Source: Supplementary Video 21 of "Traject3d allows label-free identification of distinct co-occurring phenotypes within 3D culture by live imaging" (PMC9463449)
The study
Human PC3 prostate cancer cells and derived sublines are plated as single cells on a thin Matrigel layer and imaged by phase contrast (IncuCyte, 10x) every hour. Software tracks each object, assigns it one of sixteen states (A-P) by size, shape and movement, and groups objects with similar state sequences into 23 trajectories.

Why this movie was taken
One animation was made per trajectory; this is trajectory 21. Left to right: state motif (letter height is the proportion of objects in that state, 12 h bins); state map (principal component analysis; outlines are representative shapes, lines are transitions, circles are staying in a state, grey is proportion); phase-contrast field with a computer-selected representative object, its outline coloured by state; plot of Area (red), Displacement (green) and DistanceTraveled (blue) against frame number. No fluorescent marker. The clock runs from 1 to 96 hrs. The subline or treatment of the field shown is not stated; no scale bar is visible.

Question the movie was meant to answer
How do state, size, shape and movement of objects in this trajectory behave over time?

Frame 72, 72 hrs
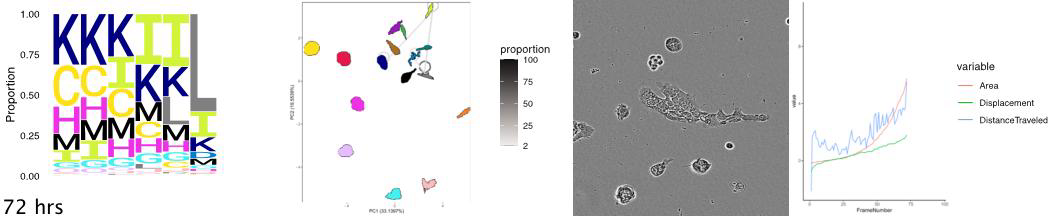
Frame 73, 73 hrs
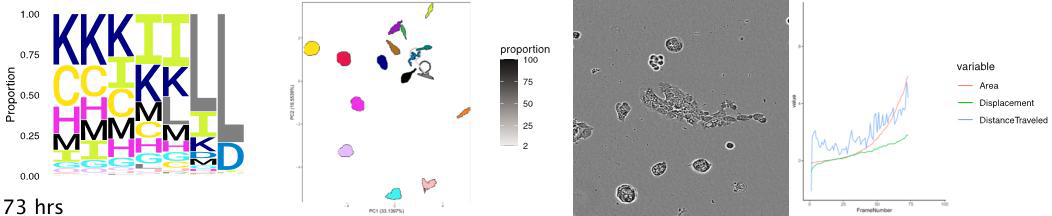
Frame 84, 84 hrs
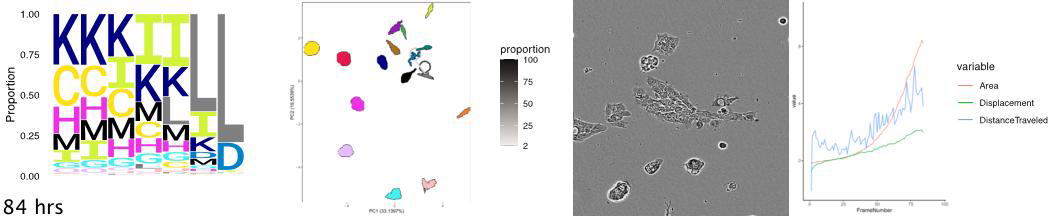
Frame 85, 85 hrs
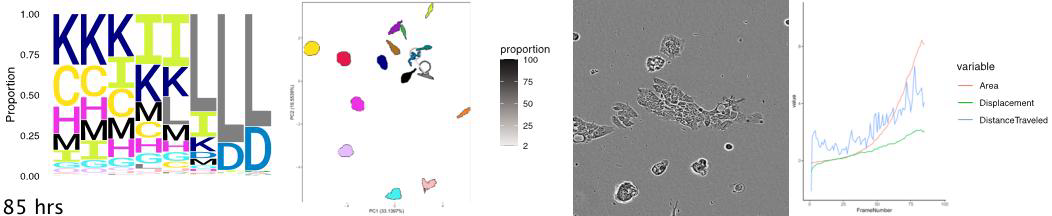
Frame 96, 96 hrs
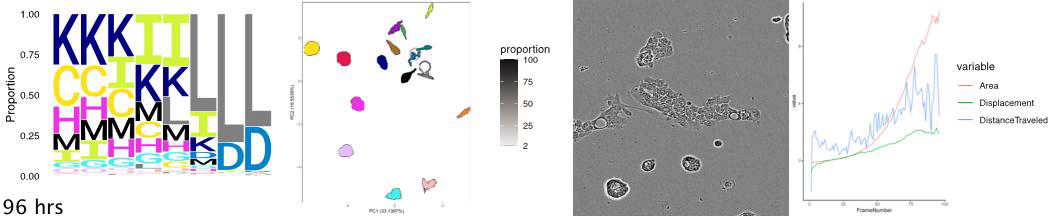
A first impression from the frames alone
Smooth-edged round spaces appear late in several places. Seen: a sharply rimmed space appears in the second sheet from about 78 hrs and in the side group by 80 to 84 hrs. More appear along the mass from 87 hrs, and the one in the second sheet enlarges. The prong cleft closes into a shrinking slit from 86 hrs. One space enlarging while another shrinks suggests more than one type. Inference: ring-like bridging gaps under edge tension, fluid-filled lumen-like pockets, large vacuoles, or engulfed or dying cells. Appearance in two separate sheets within a few hours could reflect culture age or density.

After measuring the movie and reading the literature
Late holes enclosed by cancer cell arms
After about three days, prostate cancer cells spread on gel surround smooth-edged clear spaces tens of micrometres wide; two of the five followed began as open ground or a notch that cells closed around, and how the other three began was not seen.

First, what could not be tested or came out against the reading. No stack, tracer or stain exists, so contents, sealing and edge tension are untested. The control run for this revision shows that traced area alone is not evidence of a hole: random points in the cell mass give similar areas. Only round, well-closed outlines discriminate, 0 of 600 random points against 8 of 40 hole traces, with the cut-off chosen afterwards. Those eight come from the second sheet, flank and file, the three spaces whose beginnings were not seen. None of five other movies shows the like, though only one has a comparable mass.

What is seen: in one field, spread PC3 cells surround five clear spaces in the last day of culture: in a second sheet, a side group, the flank of the tracked mass, the spindle file and the cleft between two prongs. The second-sheet hole widens about 1.5-fold between 82 and 93 h in its five well-closed traces, and appears larger still at 94-96 h where outlines are poorer. Narrowing of the cleft is by eye; tracing showed no trend.

Two of five show how they begin. The side-group space is open ground between arms at 78-79 h, at background grey, with a dark speck already lying in it; at 81 h it is a ring round the speck, and by 82-84 h the speck is outside. That speaks against a digested, engulfed cell. The cleft is an open notch whose mouth is bridged at about 86 h. In the second sheet, interior grey falls towards background as the hole widens, as expected if edge halo fills small gaps. From these I infer bridging gaps for most spaces, at about 70%. The flank ring at 87 h, nearly circular and thin-walled, could be a vacuole or sealed pocket.

Timing: a strict detector finds none in 72 frames to 72 h and hits in 5 of the last 24, but it is insensitive and outlines hide the mass before 60 h. Age, density and merging change together, so cause of timing is open.

The paper discusses late merging and shows this field in Fig. 3e and Supp Fig. 11B without remark on the spaces; Figs 1, 2, 6 and Supp Fig. 12C add nothing on them. The nearest opened paper is PC3 tube formation on Matrigel (PMC6050489). What is left is an hourly description of enclosure in one field: real, apparently unremarked, and of low interest.

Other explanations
Large vacuole or signet-ring-like cell (about 15%): for it, the thin smooth wall at 84 and 87 h and the small spiky group around the 84 h space, and the near-perfect circle at 87 h. Against: the side-group space was open ground at 78-79 h. Phase contrast cannot separate it from a gap between two curved cells.
Sealed lumen-like pocket (about 10%): PC-3 spheroids can have lumens (PMC2862707). Against: spread sheets, interior close to background grey; no polarity marker, so not excluded.
Engulfed or dying cell, entosis (about 3%): the 81 h ring holds a dark speck. Against: the speck lay in the open gap at 78-79 h and is outside by 82-84 h; the other spaces look empty.
Halo or display artefact (about 2%): halo does brighten small spaces, but 0 of 600 random points mimic a round closed hole and spaces persist for hours, moving with their sheets.

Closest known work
Nearest opened: PMC6050489 (passages): PC3 and DU-145 on Matrigel form vessel-like tubes, reduced by ZEB1 knockdown. Same: PC3 on Matrigel, cells linking up. Differs: dense seeding and counted tubes; no passage read follows a hole over time. Left as new: only the hourly description of spaces being enclosed in merging spread sheets, in one field.
PMC2862707 (opened in passages): PC-3 spheroids with lumens turn invasive and stellate. Differs: lumens in round spheroids, not holes in spread sheets.
PMC4309897, PMC4510701 (abstracts only): epithelial gap closure by contraction and crawling, dependent on geometry. Differs: closure, not enclosure, and other cells.
PMC3554680 (abstract only): collective PC3 migration in Matrigel, no holes mentioned.
PMC7563411 (abstract only): entosis.

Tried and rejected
First blob detector missed visible holes; its nulls are not used. Threshold tracing used wrongly scaled seeds except for the second sheet. Radial tracing crashed before its controls; these were run in a check and came out against area as a measure, so the earlier 'roughly doubled' is narrowed to about 1.5-fold in well-closed traces. Detector is insensitive and not comparable across zooms. Movement of the side-group hole into the flank at 85-87 h could not be settled at hourly frames. Checks failed.

